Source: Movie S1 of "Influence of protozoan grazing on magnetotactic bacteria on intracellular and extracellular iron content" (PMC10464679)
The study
The authors feed the ciliate Tetrahymena pyriformis with Magnetospirillum magneticum AMB-1, a bacterium that makes intracellular magnetite crystals (magnetosomes), or with a non-magnetic bacterium, Pseudomonas poae, and examine iron inside the ciliates and in the medium.

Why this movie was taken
It is a magnet test on T. pyriformis 1 day after feeding with AMB-1. A single panel shows the edge of a water drop of the culture. A bar magnet was placed beside the drop, on its right side, at 10 s and removed at 30 s. No fluorescent marker is mentioned for this movie, and the optics and scale are not stated. The printed clock is given as s:ms and runs from 00:00 to 48:46, read here as about 48.5 s. The paper does not identify individual objects in the frame other than T. pyriformis cells and the drop edge.

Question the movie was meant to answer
Do the position or movement of AMB-1-fed T. pyriformis cells in the drop differ before, during and after the magnet is present?

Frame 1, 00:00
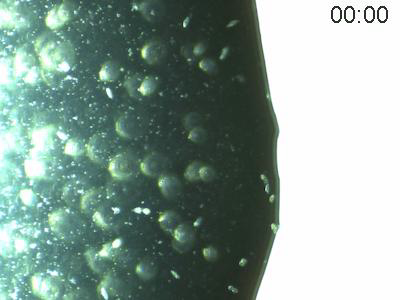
Tetrahymena pyriformis swims with rows of beating cilia and sweeps bacteria into its oral groove, where they are packed into food vacuoles, acidified, digested and expelled. These ciliates were fed AMB-1 a day ago, a bacterium that builds chains of magnetite crystals. If enough magnetite survives digestion and stays inside the ciliate, a field gradient could pull on the whole cell or a field could turn it, adding a bias to ciliary swimming. The magnet, due at 10 s beside the drop's edge, tests for that.

For now no magnet is present, so this is the baseline. The small, bright, elongated bodies scattered through the drop are most likely the ciliates, pale because they scatter light against the dark medium. They point in various directions with no obvious common alignment. A handful already sit along or near the lower part of the drop's edge, so later arrivals must be judged against these. The larger, blurred round bodies may be defocused ciliates or something else, such as droplets. The fine specks are probably bacteria, egested material or debris; the frame cannot say whether they contain magnetite. Swimming itself cannot be judged from one still.

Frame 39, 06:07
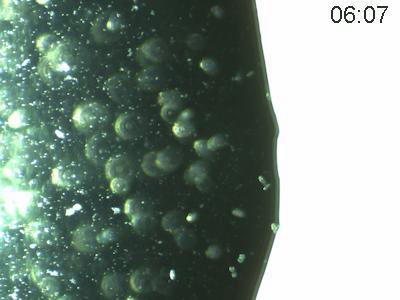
Before the stated magnet placement, the ciliates are already moving vigorously in many directions, most likely under their own ciliary propulsion: in-focus cells relocate within about a second, while many fine specks between them hold position, so bulk flow is not carrying them. One joined pair, probably the same one throughout, turns and loops through the drop, ending farther from the edge. It may be a cell late in division; wild *T. pyriformis* isolates lack a micronucleus, and such strains do not form mating pairs (PMC4045964), though two cells stuck together would look similar.

Many blurred round bodies also shift, appear or vanish, so these are more likely ciliates swimming out of focus than droplets; a few stay put and remain unidentified.

Some cells linger and pivot in place, including near the edge, where the small group persists without clear growth, and the population shows no sustained net drift toward the edge. Magnetic attraction would have to show as drift or accumulation beyond this. The drop dims slightly at about 5 s; if something such as the magnet was already coming into the light path, which is a guess, the last second is a less certain baseline.

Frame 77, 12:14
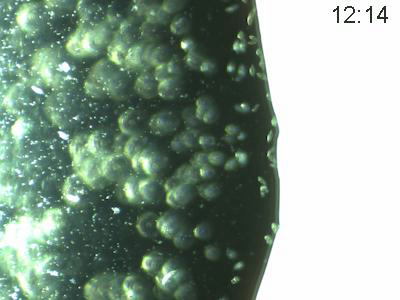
The ciliates have begun to gather on the magnet's side. From about 6.5 to 7 s, well before the stated placement at 10 s, swimmers across the interior turn from no common drift to a sustained net movement toward the edge. Visible cells near the rim roughly triple by 12 s, and more out-of-focus cells crowd the water behind. Since many fine specks hold position, at least at their depth, bulk flow is an unlikely carrier. The shift fits cells retaining enough magnetite to be biased by the field. In other work, *Tetrahymena* loaded with iron oxide were turned by a field and swam along it, so here cilia probably supply much of the speed while magnetic torque or pull biases direction.

The timing needs care. A lead of about 3 s is long for an imprecise clock, so the magnet may already have been approaching, consistent with the slight dimming just before; a spontaneous influx remains possible. The response is also uneven. A few in-focus cells stay in the interior, the joined pair probably among them at least until about 11 s, perhaps because they carry less magnetite; one elongated body there never moves and is not a swimmer. Reversal after magnet removal will be the stronger test.

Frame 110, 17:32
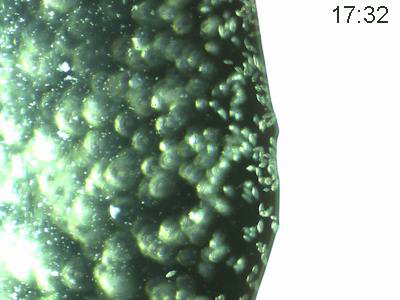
The ciliates now accumulate strongly on the magnet's side. From about 13 to 14 s they advance as a loose front with the rim still sparse. By about 16 s they cluster against the drop's edge, and by 17.5 s they form a dense band along most of it. Cells farther back still move toward the edge on balance, and blurred cells fill the water behind, so swimmers keep arriving from deeper in the drop. The build-up strengthens the case for a magnetic bias, though the early start and lack of a non-magnetic control here leave other influxes possible.

Within the last few body lengths the inward-to-edge drift weakens and the cells mostly travel along the edge, more toward its lower end, while those behind advance obliquely toward its upper end. Long axes at the rim vary, but about half lie within 30 degrees of the edge's line, against one third expected at random. Wall contact alone could do this, since *T. pyriformis* is known to slide along interfaces (PMC6284593), so pull, torque and wall guidance cannot be separated yet.

Fine specks between the cells stay put, again arguing against bulk flow; they may be stuck or lack enough magnetite.

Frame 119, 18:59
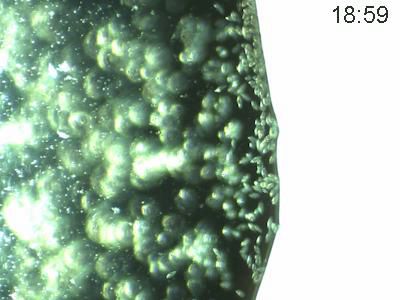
The ciliates keep packing onto the magnet's side. Over about 1.5 s, the band along the upper and middle edge thickens from a loose row into a layer several cells deep, while the lowest stretch stays sparse. Cells deep in the drop still head overwhelmingly toward the edge, so recruitment continues, though uneven crowding alone cannot map the field.

Behind the band, out-of-focus ciliates merge into bright swarms that reshape within tenths of a second. These are probably actively swimming cells overlapping through the depth of the drop, rather than fixed aggregates. Rim cells also still shift, and close to the edge there is no longer net movement toward it: motion there runs mostly along the edge, in both directions. Their long axes lean toward that line without being locked to it, so a field bias is probably combined with wall sliding, ciliary steering and collisions with neighbours.

The bias is not absolute. One sharply focused cell moves slightly inward past a stationary speck cluster, then leaves view by 18 s. It may carry little magnetite or simply be turning. The nearby specks hold position, so these swarms are not visibly sweeping fluid along at that depth.

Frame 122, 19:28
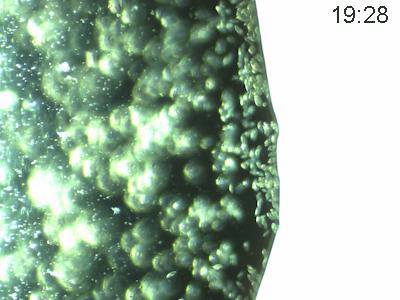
The ciliates near the magnet now redistribute and compact along the edge within about half a second. The band tightens along the upper and middle edge, where a scattered fringe becomes a layer of touching cells with a fairly distinct inner boundary. In-focus cells along the lower stretch become fewer. They may have moved along the edge or out of focus; individual paths are too crowded to follow. This fits swimmers with a magnetic bias that still steer and slide along the boundary, but the strongest packing could reflect crowding or drop shape as much as the field.

Behind them, the swarms break up and re-form between successive moments, and one very bright swarm deep in the drop shifts a little toward the magnet. Overlapping swimmers at different depths probably explain this better than clumps towed as units. The speck clusters and the immobile elongated body hold position, so bulk flow at that depth remains unlikely.

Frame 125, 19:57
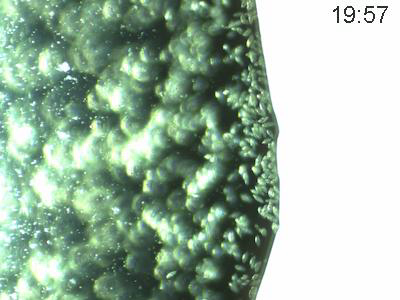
The ciliates held near the magnet are still reshuffling, and in about half a second the packed layer loosens. Its fairly sharp inner boundary breaks into a ragged fringe, and many cells that were touching now show as separate tapered bodies, still within the same zone along the edge. Separate in-focus cells also reappear along the lower stretch, so the tight packing and the thinning I noted there were short-lived rearrangements rather than a steady trend.

This fits cells that keep swimming, turning and changing depth while a magnetic bias probably limits how far they stray. Individual long axes differ, yet more of them lie close to the edge's line than chance would give, including in cells several body lengths from the wall. That leaves room for a partial aligning torque, with crowding and wall sliding as alternatives.

Behind the edge, the overlapping swimmers merge into new bright swarms while the speck clusters and the immobile elongated body stay put. Total recruitment cannot be judged over so short a time.

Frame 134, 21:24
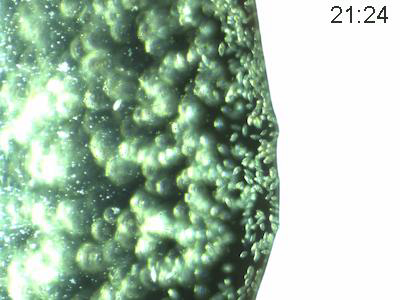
The ciliates remain concentrated on the magnet's side, and the accumulation evens out along the edge: the upper stretch fills with in-focus cells over about 1.5 s, while the middle tightens and loosens again. Sliding along the edge can supply these cells, because swimmers there now stream mainly along it. Those within a few body lengths of the rim go more toward its lower end, and those roughly five to ten body lengths back go more toward its upper end. Opposite streams across so short a distance, with fixed specks beside them, argue against one shared current. Deeper cells still drift toward the magnet on balance, so new arrivals probably contribute too.

Deeper in the drop, the brightest swarms now lie farther from the edge, with darker gaps opening between the groups nearer it. This could be cells coming in from outside the view or overlapping anew at another depth; the net motion gives no sign of a retreat.

One sharply focused cell, apparently the same one over the last few frames, swims obliquely, partly toward the magnet and partly along the edge, past specks that hold position. That fits active propulsion with a partial directional bias, though one short path cannot show that the field steered it.

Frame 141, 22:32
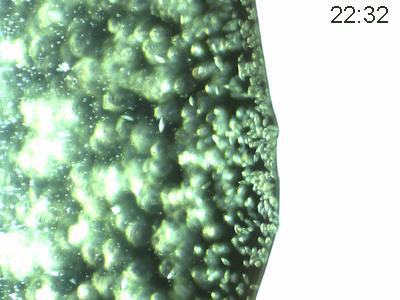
The ciliates stay concentrated on the magnet's side, but most now swim along the drop's edge rather than straight toward the magnet. Two sharply focused cells behind the crowd follow nearly straight, parallel paths along the edge, with their long axes along their travel and only slight drift toward the magnet. One can be followed for the full 1.1 s and covers roughly eight body lengths per second, comparable to free-swimming *Tetrahymena* (about 500 µm/s for a 50 µm cell, PMC8531007). Nearby speck clusters stay put, so cilia rather than bulk flow most likely carry these cells.

They are not exceptions. Across the crowd, short-term movement splits into two groups going opposite ways along the edge, and long axes lean the same way, even in cells too far back to touch the wall. They may be following a local field direction parallel to the edge, with either end leading, but wall sliding and crowding could contribute and the field itself is not shown.

At the rim, the band keeps reshuffling: the lower-middle stretch opens dark gaps, then partly refills. Behind it, swarms nearer the edge re-form, so the gaps I noted earlier were transient. The holding zone persists while its members keep moving.

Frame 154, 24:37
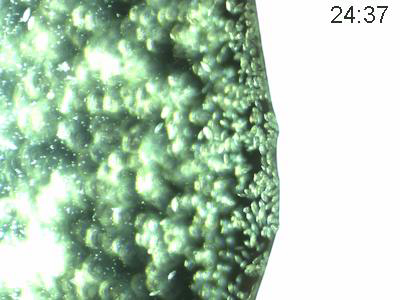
The ciliates remain held on the magnet's side, in balance between retention near the edge and constant movement within it. The crowd of separately visible cells reaches farther back from the edge by the end, but its depth rises and falls over these two seconds. More cells moving into focus would add to the same picture, so depth alone is no measure of growth; still, cells deep in the drop drift toward the magnet on balance, so recruitment probably continues. A dark gap beside the middle edge while cells cluster just below it again points to mobile swimmers rather than a fixed magnetic pile.

Behind the crowd, one slender, focused cell moves obliquely away from the magnet between about 22.5 and 22.9 s, along its long axis, while most others keep travelling along the edge. About six in ten separable cells now lie within 30 degrees of the edge's line, against one third at random. The speck clusters do not move with them, so these are probably cilia-driven paths. The field or boundary therefore orders the population without preventing outward swimming; low magnetite load or ordinary turning could explain the exception.

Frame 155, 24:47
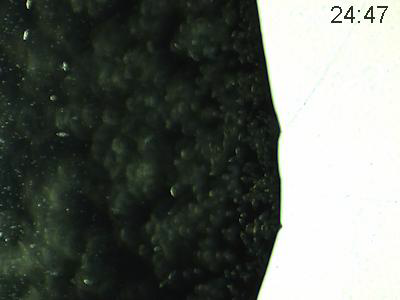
The ciliates probably remain gathered on the magnet's side: their apparent disappearance is too fast and too widespread to be dispersal. Swimming at six to ten body lengths per second, cells could cover only one or two body lengths between these frames, about 0.16 s apart, yet the whole drop darkens at once, most likely from a change in lighting or exposure. Many small, dim bodies are still faintly visible from the interior to near the edge, and the immobile speck cluster holds its place, so neither the cells nor the fluid has been swept away.

The dark strip at the rim cannot be read as cells retreating, because cells there may simply scatter too little light to show. The bright swarms deep in the drop fade too, so their brightness depended on lighting as well as cell overlap, and I would not use it to estimate cell numbers. The magnet is not due to be removed until 30 s; its movement could have altered the light, but nothing here shows that or a release of the cells.

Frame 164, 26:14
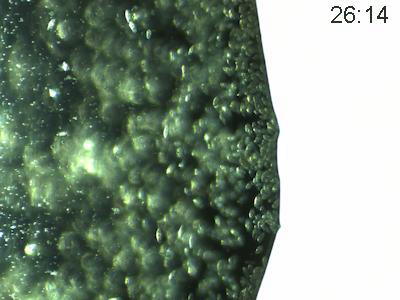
The ciliates are still gathered on the magnet's side, so the sudden dimming was not a release. As brightness returns over about 1.5 s, a dense population reappears along most of the edge from the outset, too quickly for the whole crowd to have left and swum back. Changing light makes cell counts unreliable, and the deeper spread of visible cells cannot be taken as recruitment.

Within the holding zone the cells keep rearranging: a dark gap opens beside the lowest stretch of rim, while deeper swarms reshape within tenths of a second, probably as swimmers overlap. Movement near the edge still runs mainly along it, in both directions, so the streams survived the lighting change. Speck clusters and the immobile body again stay put, giving no sign of bulk flow at their depth.

One focused cell, apparently the same throughout, hovers and turns, then swims roughly along the edge and slightly away from the magnet, long axis near its path. Its path along the edge is shared by much of the crowd, so it need not be overriding a magnetic bias; its hovering and turning do show ciliary steering still at work.

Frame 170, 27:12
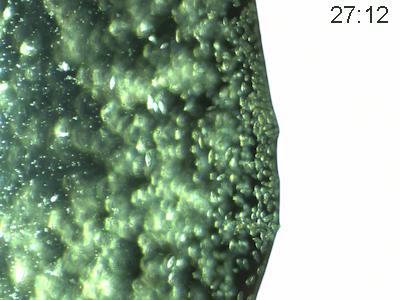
The ciliates stay concentrated on the magnet's side, and swimmers behind the crowd clearly travel along the edge in opposite directions at once. One, followed for the full second, keeps a nearly straight course with its long axis along its path, covering roughly six body lengths and drifting slightly away from the magnet. A loose group crosses the other way, drifting slightly toward it, while speck clusters and the immobile body stay put.

One shared current cannot carry cells both ways, so cilia probably drive them. About two thirds of separable cells now lie within 30 degrees of the edge's line, twice the random share, including cells five to ten body lengths from the wall. Such two-way order fits magnetite from digested AMB-1 holding the long axis to a local field direction without the whole population sharing one leading end. Wall guidance and crowding are weaker explanations that far back, but not excluded.

At the rim, the middle band stays crowded, while the lowest stretch empties, partly refills and empties again before scattered cells reappear: local turnover, not release. Brightening continues, so cell numbers remain unreliable.

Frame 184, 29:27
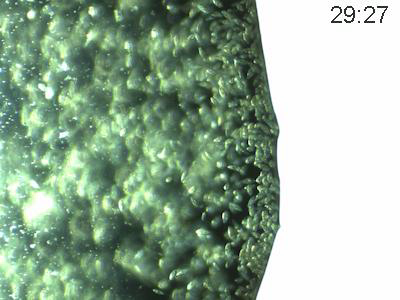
The ciliates remain held on the magnet's side just before its stated removal, and their order peaks, then starts to fail. At about 27 to 29 s roughly seven in ten separable cells near the edge lie within 30 degrees of its line, and most move along it in both directions. In the companion movie of the same study, AMB-1-fed cells turn round when the magnet is reversed, so a magnetic torque on the cell is a reasonable explanation. In the last half second the share behind the rim drops to about half, while cells at the rim itself stay aligned.

In the last second, the lowest stretch of rim fills with closely packed cells, while dark gaps open among those near the middle edge. Blurred ciliates also spread across much of the darker, speck-rich interior. Deep in the drop, movement toward the magnet no longer exceeds movement away, so net recruitment has faded. With the rim still populated, this is not yet a release, but the loss of order may mean that the magnet is already moving.

The focused group moving along the edge continues briefly, drifting slightly toward the magnet at very roughly eight body lengths per second. Speck clusters and the immobile body stay put, so cilia remain the likeliest engine.

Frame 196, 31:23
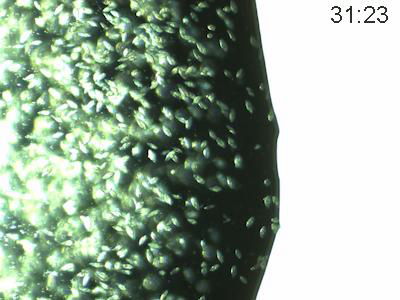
The ciliates leave the rim as the magnet is removed, the reversal this test needed. The band still lines the edge at 29.5 s, loosens by 30.1 s, then retreats over the next second or so, leaving a dark margin with only scattered cells. Those stragglers remain visible, so the margin is truly depleted, not just dimmed. Behind the rim the shared axis along the edge is lost first, down to the random share by 30 to 30.5 s while the cells are still crowded, and net movement switches to inward. Loss of order before the crowd thins argues that the field, more than packing, had been ordering them. This strongly supports magnetic retention, probably by magnetite from AMB-1.

The retreat covers several body lengths, within reach of ciliary swimming, but random spreading alone should leave the rim densest. Escape from crowding, turning at the edge or the moving magnet's changing field could add an inward bias. Backflow is also possible, because the crowd now hides most of the specks that earlier argued against it.

Blurred swarms give way to many sharp, separate cells, so the cells have probably changed depth as they spread. The lighting also shifts, so numbers there remain uncertain.

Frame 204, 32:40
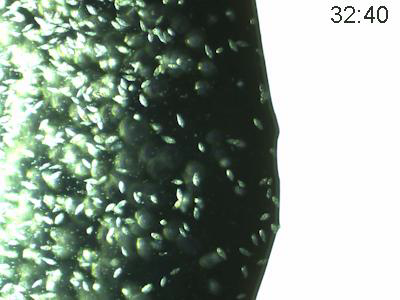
The ciliates keep withdrawing from the magnet's side, and the depleted zone now reaches well into the drop. The crowd's inner retreat is uneven but sustained: its fringe recedes by very roughly three to five body lengths in this 1.3 s. That is about half the speed of the individual swimmers, roughly six body lengths per second. About three times as many short tracks lead inward as outward, so the withdrawal carries a real inward bias, not just random spreading. Its cause remains a guess: release from crowding, turning at the boundary, or a field that changed direction as the magnet was moved.

The lower rim keeps a sparse string of cells throughout, resembling the small group there before the magnet came. These cells were not swept inward, which argues against a uniform backflow there, though not against flow elsewhere. The axis along the edge has gone from the retreating crowd: deeper cells more often lie across that line, while those in the fringe lie obliquely. This fits long axes following the new, inward paths, with individual headings still varied. Some faint, blurred bodies remain in the cleared zone, so part of the thinning may be cells changing depth.

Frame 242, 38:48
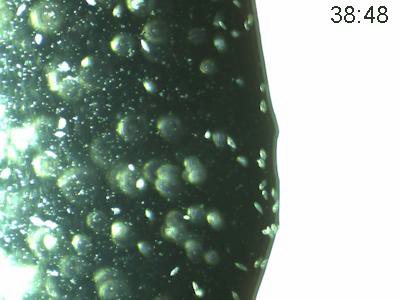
The ciliates finish dispersing from the magnet's side, and this part of the drop returns to something like its sparse state before the magnet. Clearance is front-loaded: the crowd thins through its whole depth from 32.5 to about 35.4 s, then few focused cells remain and change slows. This reversal strengthens the case for field-dependent retention, probably by magnetite from AMB-1.

As the crowd parts, the fine specks reappear and many hold position, which weakens the backflow I considered earlier and favours ciliary swimming. Many cells have probably left this view for the drop's interior, where bright swarms persist, but not all: blurred round bodies between there and the rim shift and regroup, most likely ciliates swimming at another depth. The brighter background makes them easier to see, so their number is uncertain.

The sparse rim string persists and rearranges, supporting ordinary edge residence that needs no magnet.

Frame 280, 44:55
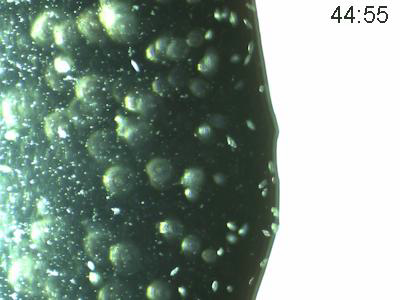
The ciliates keep exploring this part of the drop without the magnet, and the edge accumulation does not rebuild. The rim stays sparse for the whole six seconds; a few extra cells appear along its lower part near 39.5 to 40.5 s, then thin again.

Blurred swimmers do regroup behind it. From about 42.5 s they gather in mid-drop, and a second later form a loose diagonal trail reaching toward the lower rim, but it has largely broken up by 44.5 s. Out-of-focus cells behind the rim mostly move one way, toward the edge's upper end and slightly inward, at very roughly four to five body lengths per second. In-focus cells travel both ways, and fine specks at another depth hold position. A shared cause therefore seems likelier than chance encounters: a common swimming direction, hydrodynamic coupling or a local current at the blurred cells' own depth, which the specks cannot exclude. Brief grouping needs no nearby magnet, whereas sustained rim packing occurred only around its presence.

At least two elongated bodies short of the rim never move, and some rim bodies occupy the same spots at both ends, so part of what I called edge residence may be stuck or inactive cells.

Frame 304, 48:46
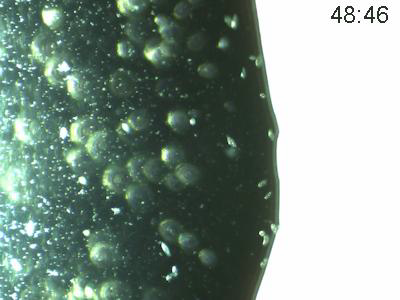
The ciliates still swim freely and do not return to the rim, so the movie ends much as it began: a sparse edge population, with active cells behind it. Out-of-focus swimmers keep gathering and separating in mid-drop, moving mostly toward the edge's upper end and slightly inward, but none of these groups becomes a band.

One slender, focused cell swims almost straight the other way for about 2.5 s, long axis along its path, at roughly five to six body lengths per second. It travels mostly along the edge with some drift toward the magnet's former side, past specks that stay put, so cilia most likely drive it. Swimming along the edge thus occurs without the magnet too, and a single such path says little about the field; the stronger evidence is that order across the crowd rose during exposure and collapsed at release.

At least one blurred round body holds its place, so not all of these are swimmers.

Overall, cells packed at the rim around and during magnet exposure and dispersed after removal. This supports reversible magnetic retention, probably through AMB-1 magnetite; one trial, an early onset and no control shown here leave that cause inferred.

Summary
*Tetrahymena pyriformis* swims with cilia and eats bacteria into food vacuoles. If magnetite from AMB-1 remains inside a day after feeding, a magnet could pull or turn the cell and so bias its swimming.

At 0 to 6 s the ciliates swam in many directions, with only a few at the drop's edge. Net movement toward the edge began at about 6.5 to 7 s, before the stated placement at 10 s. A loose front advanced at 13 to 14 s, and a dense band lined most of the edge by 17.5 s. While held, cells kept swimming, increasingly along the edge in both directions, and their long axes became partly aligned with it. Deep cells kept arriving until about 25 s. Fine specks stayed put, making bulk flow at their depth an unlikely carrier. Dimming near 24.8 s was a lighting change, not dispersal.

Alignment failed from about 29 s, the band loosened by 30.1 s, left a depleted margin by 31.4 s, and had largely dispersed by about 35.4 s. The edge then stayed sparse to the end, although cells still swam and briefly grouped behind it.

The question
Yes, position differs: cells are sparse at the edge at 00:00, packed there at 19:28 and 24:37, withdrawing at 31:23 and sparse again at 48:46. Movement differs too: net drift toward the magnet's side, then two-way swimming along the edge, then net drift away. Near the edge, the share of separable cells lying within 30 degrees of its line rose from about 44% to 69%, fell to the random third at release, and was a little over half afterwards. I found no clear change in swimming speed.

The movie answers the descriptive question clearly, but the cause only partly. Loss of order and reversal at about 30 s strongly support magnetic retention, and in the companion movie AMB-1-fed cells turn when the field is reversed. However, the drift began about 3 s early, lighting changed, this is one trial, and no non-magnetic control or view of intracellular magnetite is shown here.

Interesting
1. The crowd's inner retreat after 30 s ran at about half the individual swimming speed, with inward tracks outnumbering outward ones about three to one, and left the edge emptier than the water behind, unlike simple random spreading. Cells may be escaping crowding or low oxygen, or responding to the moving magnet. Confidence in the retreat is high; in its cause, low. Withdraw the magnet at different speeds and directions, and measure oxygen.

2. Held cells streamed along the edge in opposite directions, often with those near the rim going one way and those behind the other. Magnetite may fix the axis while cells differ in which end leads, or wall sliding and crowding may organise them. Confidence is high for the two-way motion, low for its cause. Map the field and rotate the magnet relative to the edge.

3. Alignment was partial, extended several body lengths from the wall, and collapsed while cells were still crowded, which favours a magnetic torque over packing. Yet swimmers also favoured the edge direction after removal. Confidence is moderate. Compare uniform and gradient fields, using sparse cells, immobilised cells and cells fed *Pseudomonas poae*.

